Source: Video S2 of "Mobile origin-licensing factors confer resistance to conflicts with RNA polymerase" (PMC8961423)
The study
The authors rebuild origin licensing from purified budding yeast proteins (ORC, Cdc6, Cdt1-MCM) on single DNA molecules and use TIRF microscopy to ask what happens when a transcribing T7 RNA polymerase (RNAP) meets licensing factors. There are no cells.

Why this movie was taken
It tests encounters with several MCM double hexamers (MCM DH), loaded under conditions favouring multiple loading, including away from the origin ARS1. The 21 kb DNA is tethered to the glass at one end and stretched by buffer flow; it is not shown. RNAP is stalled near its promoter without UTP; supplying all NTPs lets transcription continue. Panels, left to right: RNAP (amber), MCM DH (fire colour scale, purple dim to yellow and white bright; brightness reflects the amount of labelled MCM), and merge. Other spots in the crop may not belong to the same DNA. The printed clock runs from 0 to 694.2 s over 90 frames, about 7.8 s apart. No scale bar.

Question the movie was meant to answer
What happens to RNAP and to the MCM spots when RNAP encounters several MCM double hexamers on one DNA?

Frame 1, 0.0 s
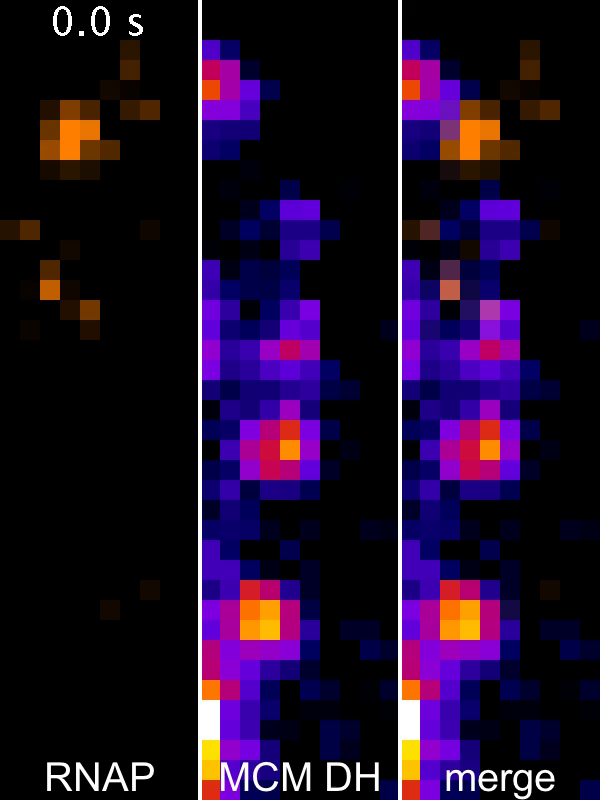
The filmed system is a licensed DNA with a transcription motor at one end. In licensing, ORC, Cdc6 and Cdt1 load two MCM hexamers head-to-head around double-stranded DNA. Until firing factors activate it, this double hexamer does not unwind DNA, and other work shows it can slide slowly and passively (PMC7998030). T7 RNAP is a small single-subunit motor that moves one way along its template, powered by nucleotide addition. Once all NTPs let it leave its stall, RNAP must deal with each ring in its path: stop, bypass it, evict it or push it. Pushing should make RNAP and MCM travel together, and gathering several rings should add up their signals.

Now RNAP and MCM appear still separate. RNAP forms one compact spot, probably near its promoter, with no strong MCM signal centred on it. Beyond it, roughly in line, lie two weak MCM signals and then two stronger ones, consistent with loading at several sites. The stronger spots probably carry more labelled MCM, though brightness alone does not count double hexamers. The MCM signals along the crop's edge may belong to other DNAs. A fainter RNAP signal between the two weak MCM signals may be a second polymerase, on this DNA or a neighbour, or background. One frame cannot show whether RNAP is already moving.

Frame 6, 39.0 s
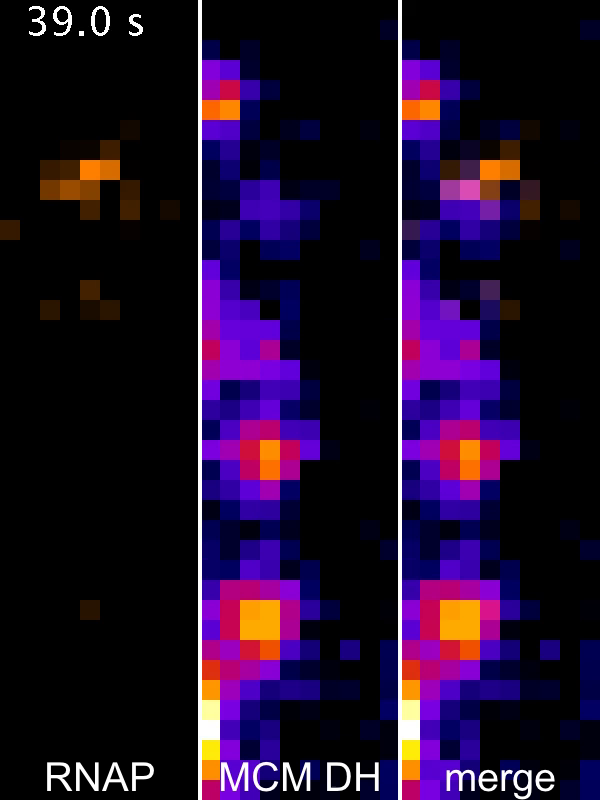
RNAP has left its starting position and is transcribing toward the first MCM ring. Its spot shifts along the DNA by more than its frame-to-frame jitter, while the nearest weak MCM signal shows no clear net movement. The gap therefore closes mainly because RNAP advances, as expected for a motor powered by nucleotide addition approaching a ring with no motor activity of its own. By 39 s their edges overlap, so an encounter may be beginning, though optical blur makes close neighbours overlap before they touch. Nothing yet distinguishes stopping, bypass, eviction or pushing: the first MCM signal is still present, and its brightness only flickers.

The MCM signals farther along hold their places, so the whole DNA is probably not shifting or stretching, and those rings are not sliding detectably.

The fainter RNAP signal between the two weak MCM signals recurs at nearly the same place, so it is probably a bound, non-advancing polymerase. Whether it sits on this DNA is not yet clear.

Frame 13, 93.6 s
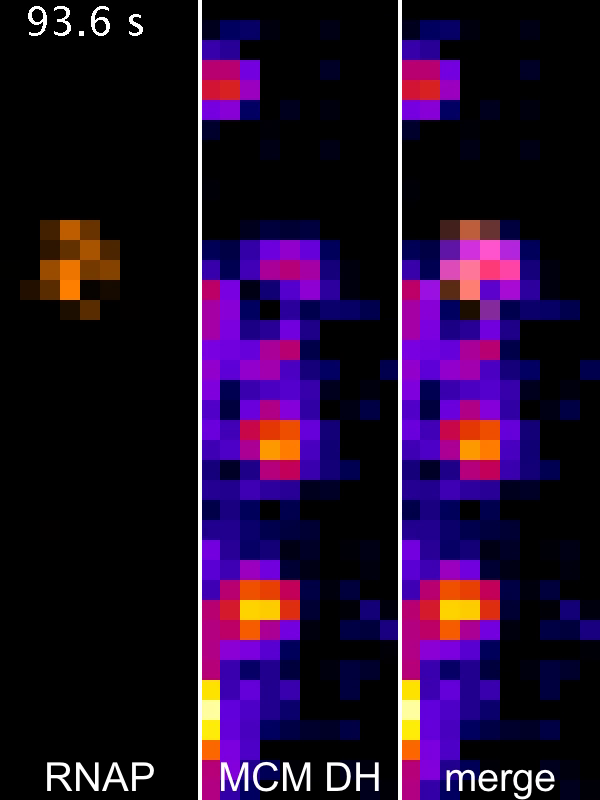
RNAP has reached the first MCM signal and is now probably pushing it along the DNA. RNAP closes the remaining gap by about 54–62 s, while that MCM signal has barely moved; MCM then shifts in the direction of transcription, most clearly after 78 s, and stays overlapped with RNAP through 93.6 s. The other MCM signals do not advance with it, so drift or DNA stretching cannot explain the movement.

This weakens three alternatives: RNAP is not stably blocked, has not left the ring behind, and has not evicted it. Probably the motor's forward steps bias the sliding of a closed ring around duplex DNA, although diffusion followed by blocked backsliding would look the same here.

The fainter RNAP signal ahead is no longer separate; it may have merged optically with the advancing RNAP, bleached or dissociated. The second MCM signal remains distinct, and the first one's modest brightening is within flicker, so no rings have visibly gathered yet.

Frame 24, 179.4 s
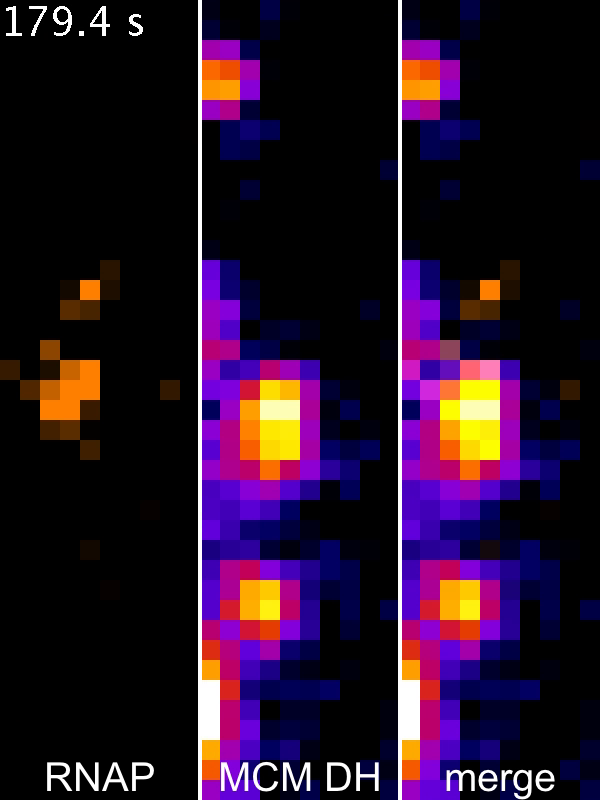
RNAP is sweeping MCM rings together along the DNA. The first MCM signal, advancing with RNAP, closes on the second by about 125 s; by 140 s they form one brighter signal just ahead of RNAP. This pair then moves to the third, bridging the gap by 164 s and forming one continuous, elongated and still brighter signal by 179 s. The first two sites are empty of spots while the fourth MCM holds its position and roughly its brightness, so redistribution explains this better than new loading or brighter illumination.

RNAP stays at the rear edge of the cluster, arguing further against bypass or eviction. Probably the motor pushes the first ring, which pushes the next, although optical blur hides whether rings touch. The third has not clearly advanced, so whether the whole group can move remains open.

A fainter RNAP signal separates behind from about 148–164 s. It lies where the dim one lay before, so this is probably the same stationary polymerase coming back into view after the leading RNAP passed its position. RNAP and the first MCM signal both crossed that position without stopping. A closed ring should not pass a polymerase bound to the same duplex, so the dim one probably belongs to a neighbouring DNA or the glass.

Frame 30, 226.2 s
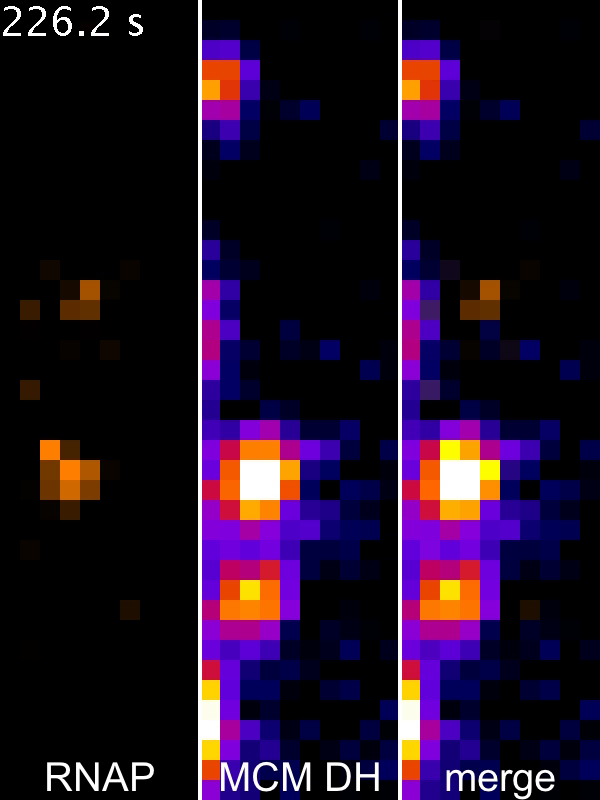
RNAP is now probably pushing the gathered MCM rings as a group, which settles the open question of whether the third MCM can move. The cluster first tightens from an elongated signal into a compact one by about 195–203 s, then advances fairly steadily toward the fourth MCM through 226 s. RNAP advances with it, overlapping its rear half, and no separate MCM signal is left behind at the third site. Ring-on-ring pushing fits this best, and any extra drag from several rings has not stopped the motor.

The fourth MCM stays near its original place and persists, so the gap closes because the cluster moves. Weak MCM signal bridges the gap at 226 s, but blur could produce this before contact. The cluster's brighter core probably reflects tighter packing, since the fourth ring has not joined.

The dim RNAP signal behind flickers but does not follow, so the leading RNAP appears to drive the movement. It stays at a position the moving group has already crossed, which again suggests that it is not on this DNA.

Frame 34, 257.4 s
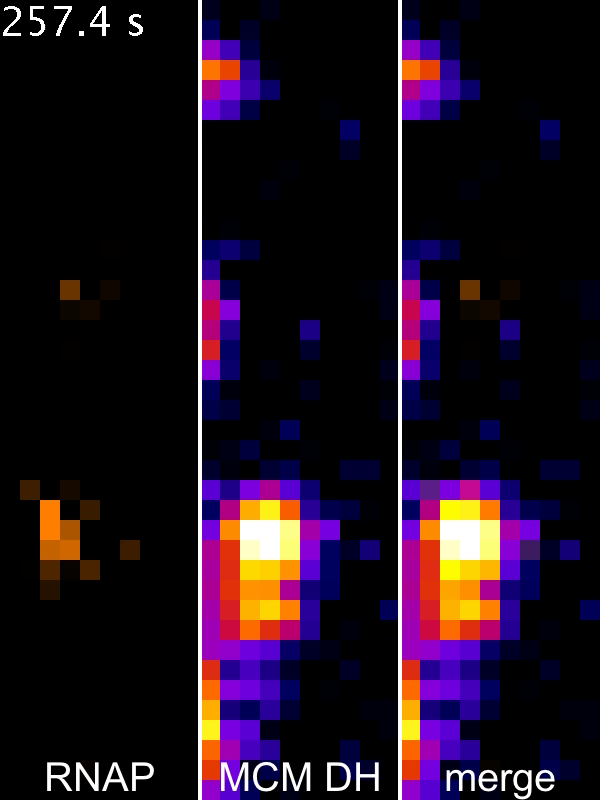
RNAP is still driving the three-ring-site MCM cluster forward and has now brought it up to the fourth MCM. Cluster and RNAP advance together by a similar distance with no obvious stall, so the load of several rings still does not stop the motor. No MCM signal is left behind, which again argues against rings being bypassed or dropped.

The fourth MCM keeps its place to within about a pixel while the gap shrinks. A bridge strengthens at about 242 s, thins again at 250 s, and by 257 s the two signals form one elongated body. That flicker suggests optical overlap, perhaps with DNA fluctuations, rather than firm contact. The fourth is still a distinct leading lobe and the core has not gained its brightness, so the rings have not fully gathered, and whether this last MCM will yield is untested.

RNAP now overlaps the cluster's bright core rather than only its rear, probably because the two are too close to resolve. The dim RNAP signal behind still does not follow.

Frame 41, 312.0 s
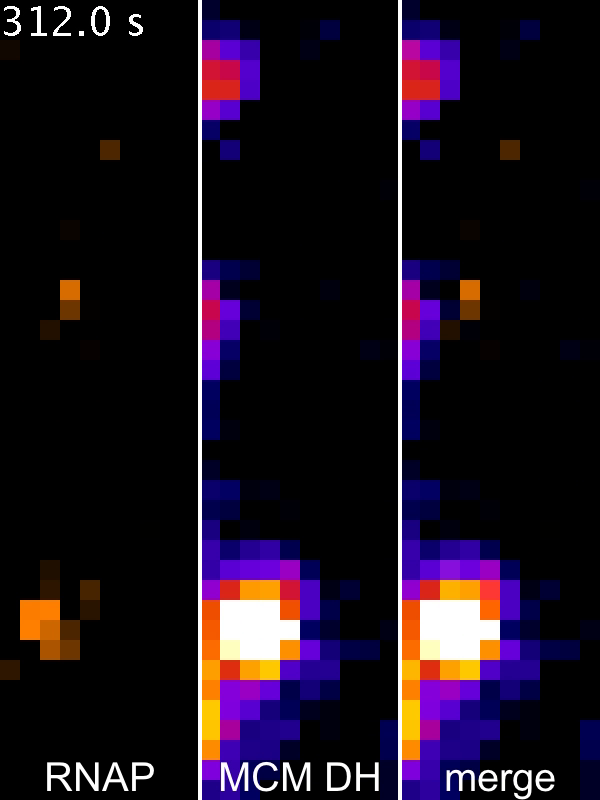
RNAP has gathered the fourth MCM into the cluster and is now probably pushing all the rings it has met. The elongated body shortens from 265 s into one round, brighter MCM signal by about 281 s. That signal then advances through 312 s, its front edge passing beyond where the fourth MCM had sat. So the last MCM probably yields too, although the spot still covers that site, and a small shift left behind could be hidden.

RNAP keeps moving with the cluster after the merger. Its pace is perhaps slightly lower than before but there is no stall, so the added load is well within what the motor can move. T7 RNAP's force probably far exceeds the sliding resistance of these closed rings. The larger bright core fits accumulation without noticeable loss, but display saturation and the neighbouring edge signal prevent counting rings.

The dim RNAP behind remains in place, again pointing to the leading RNAP as the motor.

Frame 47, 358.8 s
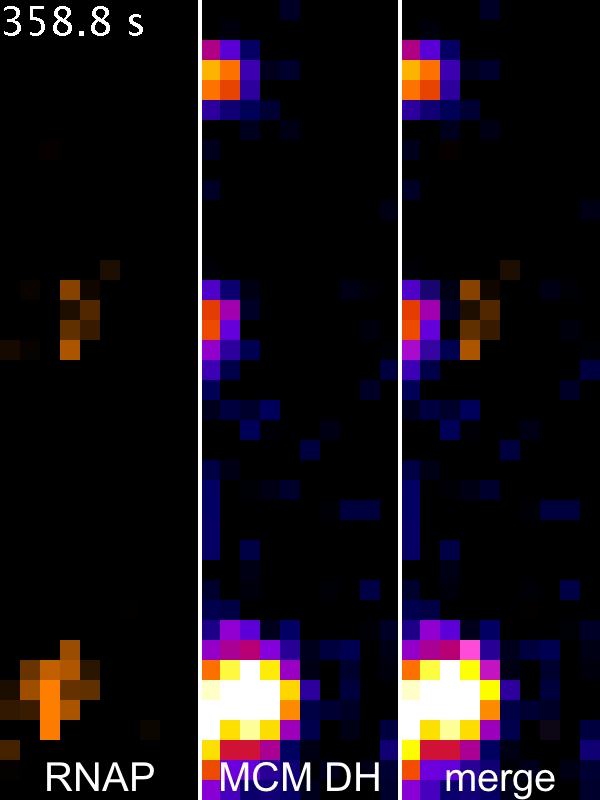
RNAP is still pushing the gathered MCM rings, and the group has now cleared the fourth site. Cluster and RNAP advance together without a stall or separation, although RNAP moves about a fifth more slowly than in the stretch before the fourth MCM joined. The larger load may slow it, but local sequence could do the same. The fourth MCM's former position is now left dark behind the cluster's trailing edge. This resolves the earlier doubt: the last ring has probably yielded too, rather than being passed or left behind under the blur. The edge MCM signals farther back keep their places, so drift cannot explain the advance.

The cluster keeps its bright core, giving no sign of substantial ring loss, as expected if closed double hexamers slide without opening. From about 351 s its signal fuses with the edge MCM signal ahead. That may be overlap with another DNA, so the broader shape is not evidence of a fifth capture.

The dim RNAP behind flickers in place, still not contributing to movement.

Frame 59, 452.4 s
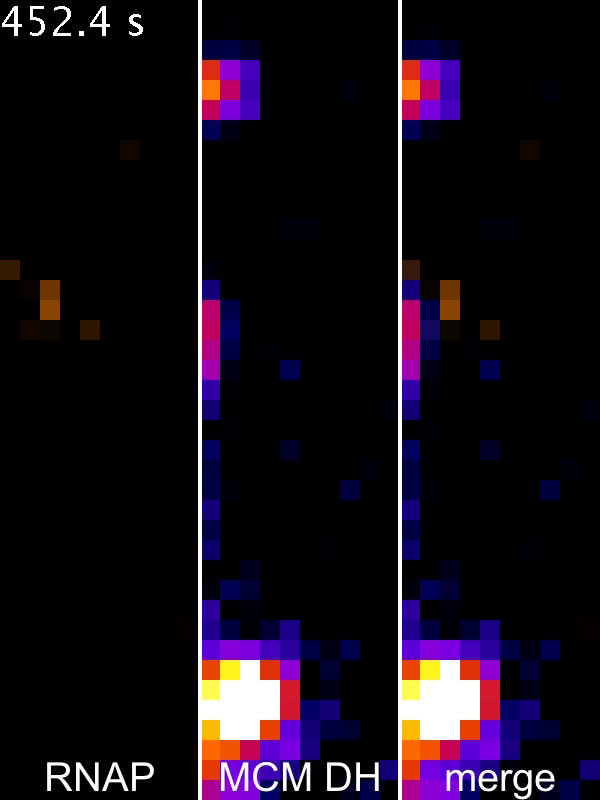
The leading RNAP has lost its signal and the MCM cluster has stopped advancing, most likely because both have reached the end of the DNA. RNAP overlaps the cluster at full brightness at 358.8 s, is gone at 366.6 s and does not return, while the dim RNAP behind remains detectable, so the imaging channel has not failed. The cluster stops at the same time, to within about a frame, and stays put through 452 s although its earlier pace would have carried it clearly farther.

In the study's nucleosome and ORC movies, RNAP starts at about the same place in the crop and disappears after nearly the same distance, and the MCM pushed in the nucleosome movie stops there too. Such a repeated stopping place points to a fixed feature of the DNA, so RNAP probably ran off or terminated there. Bleaching of an RNAP blocked at the end remains possible. Because the end itself could halt the rings, this stop alone does not prove that RNAP was the motor; that rests on the long joint movement before it.

The gathered rings stay behind, compact and still bright, so losing RNAP does not visibly take MCM off the DNA. Nor do they slide back or spread detectably, although saturation and the adjacent edge signal could hide small changes.

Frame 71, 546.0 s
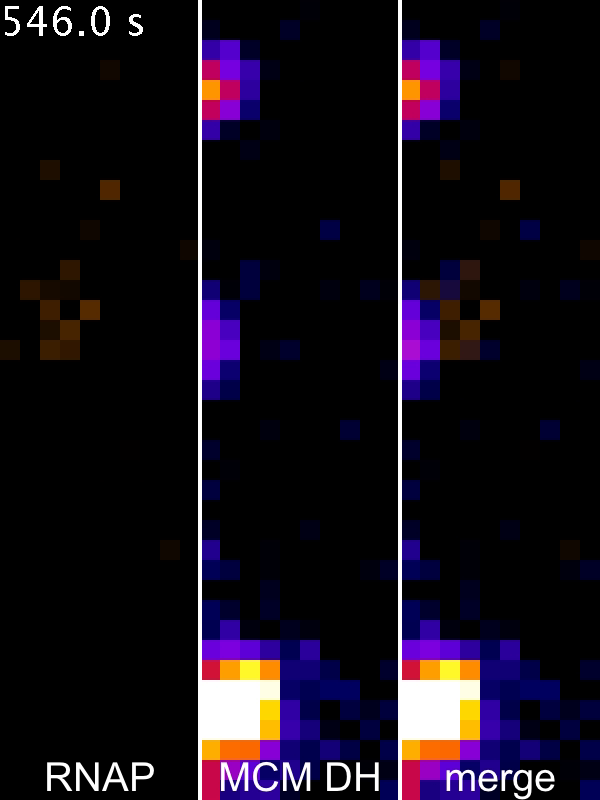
The gathered MCM rings stay parked where RNAP left them, so the system is essentially static without its motor. No leading RNAP signal returns, and the cluster makes no net progress along the DNA in another 94 s. It also hardly fluctuates sideways, much less than RNAP did near the start of its track. Such a quiet spot would fit a position close to where the DNA is fixed to the glass, so the rings may be resting against the attached end, although a bright cluster is also located more precisely.

The MCM signal remains bright and compact about 180 s after the leading RNAP vanished. This suggests the pushed rings are still closed around DNA rather than damaged and falling off, and that neither a backward slide nor spreading is detectable. However, saturation and the adjoining edge signal could hide loss of a ring or small rearrangements.

The dim RNAP behind persists, flickering between compact and diffuse without a clear downward trend.

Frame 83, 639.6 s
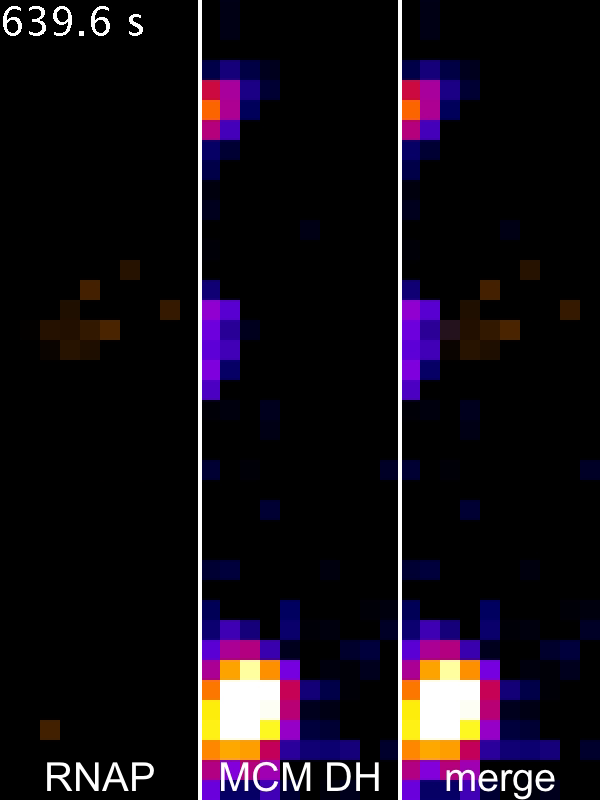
The system remains at rest: the gathered MCM rings stay on the DNA without a motor and go nowhere. No leading RNAP signal returns, and about 270 s after its loss the cluster's rear still sits very nearly where it left it, with almost no sideways movement. The longer wait strengthens the view that the rings stay closed around the duplex after being pushed, and that their own diffusion is too slow, or too confined where they are, to spread them detectably. In other work, loaded MCM diffuses only slowly even in high salt (PMC7998030). Saturation could still hide loss of a ring.

The dim RNAP behind nearly vanishes at about 562 s but is back at the same place by 577 s and compact again at 624 s, so it is blinking or flickering rather than leaving. It is probably a stationary polymerase on a neighbouring DNA or the glass, since the leading RNAP and a ring crossed its position without being held up.

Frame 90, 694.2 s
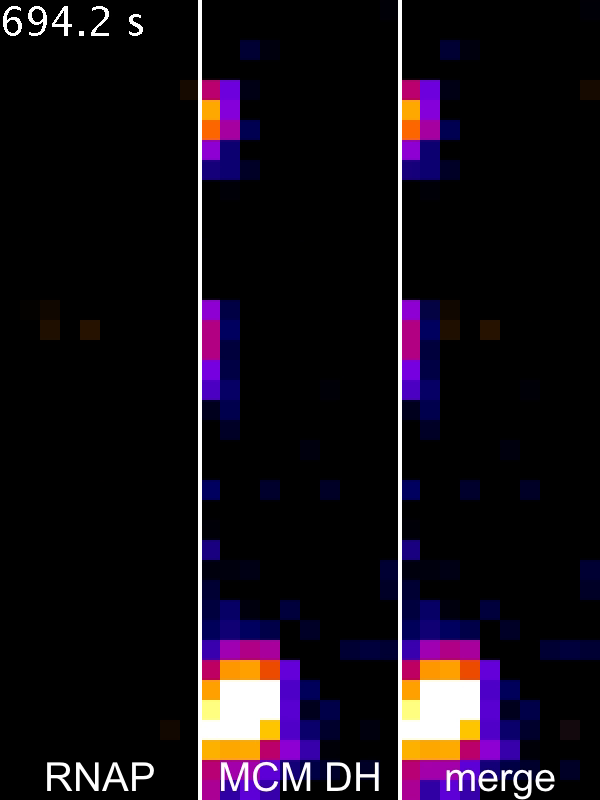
The system ends at rest, with the gathered MCM rings held on the DNA and no motor moving them. No leading RNAP signal returns, and nearly 330 s after its loss the cluster's trailing edge has scarcely moved along the DNA. Its core stays bright, with only frame-to-frame changes in shape, and no MCM signal reappears at the emptied sites behind it. Being pushed together therefore does not seem to make the rings fall off or spread back, as expected of double hexamers that stay closed around duplex DNA, although saturation could hide loss of a ring and the DNA end probably confines them on one side.

The dim RNAP behind is compact at 671 s, then nearly disappears from 679 s to the end. This fade lasts longer than the earlier one it recovered from, so bleaching or release is more likely here, but the movie ends before flicker can be excluded.

Taken together, the movie best supports one RNAP probably pushing MCM from four sites into a single group, probably as far as the end of the DNA. Licensing complexes would then be relocated rather than erased, though it does not test whether these rings can still start replication.

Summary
MCM double hexamers are closed rings around duplex DNA with no motor activity before firing; T7 RNAP is a one-way motor powered by nucleotide addition. RNAP and four MCM signals began apart. By 39 s RNAP was advancing toward the first, which it reached at about 54–62 s and moved clearly after 78 s. The second MCM joined by 140 s and the third by 179 s, forming a brighter cluster that moved with RNAP. The cluster reached the fourth by 257 s, merged with it by about 281 s and had cleared its site by 358.8 s. Pushing, with ring probably driving ring, best explains this joint movement and the emptied sites. The leading RNAP signal was lost between 358.8 and 366.6 s and the cluster stopped at the same time, probably at the end of the DNA. It stayed bright and nearly stationary to 694.2 s, so the rings outlasted the detectable motor without visibly falling off or spreading back.

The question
RNAP was not stably stopped by the MCM rings, did not visibly bypass them and did not evict them in bulk. It travelled with them and gathered four MCM signals into one group. The movie answers this clearly at the level of spots: compare 0.0, 179.4 and 312.0 s for gathering, and 358.8 s for the vacated fourth site. It answers only partly at the molecular level. Blur hides direct contact, saturation and the neighbouring edge signal prevent counting rings, and a partial loss could be missed. RNAP's disappearance is probably run-off or termination at the DNA end, because RNAP in two other movies of the study vanishes after nearly the same travel; bleaching of a blocked RNAP is not excluded. Whether the moved rings can still fire is untested.

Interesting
1. RNAP never stalled as rings accumulated, and with three ring sites in tow it moved about as fast as when it ran free. After the fourth joined, RNAP moved about a fifth more slowly and the cluster's rear about a tenth. RNAP in the nucleosome and ORC movies showed no such slowing over the same last stretch, so geometry alone is unlikely; load or local sequence may explain it. Low confidence from one molecule; measure speed against ring number on many DNAs, or under optical-trap load.

2. The cluster stayed put for nearly 330 s without detectable RNAP. In the nucleosome movie, a pushed MCM parks at almost the same place and then hardly fluctuates sideways, which suggests the glass-attached DNA end. Slow diffusion would also help: at the 0.0023 kb² per second measured for loaded MCM in high salt (PMC7998030), a free ring would wander only about 1 kb in this time. Moderate confidence in the end, low in which end; label both DNA ends and vary salt.

3. The dim RNAP signal stays at a site that the leading RNAP and first MCM crossed without being held up. A closed ring should not pass a bound polymerase, so it is probably off this DNA. Late in the movie it shifts slightly along with the edge MCM signals while the cluster holds still, which favours a neighbouring DNA over the glass. Moderate confidence that it is off this DNA; stain DNA and reverse flow.

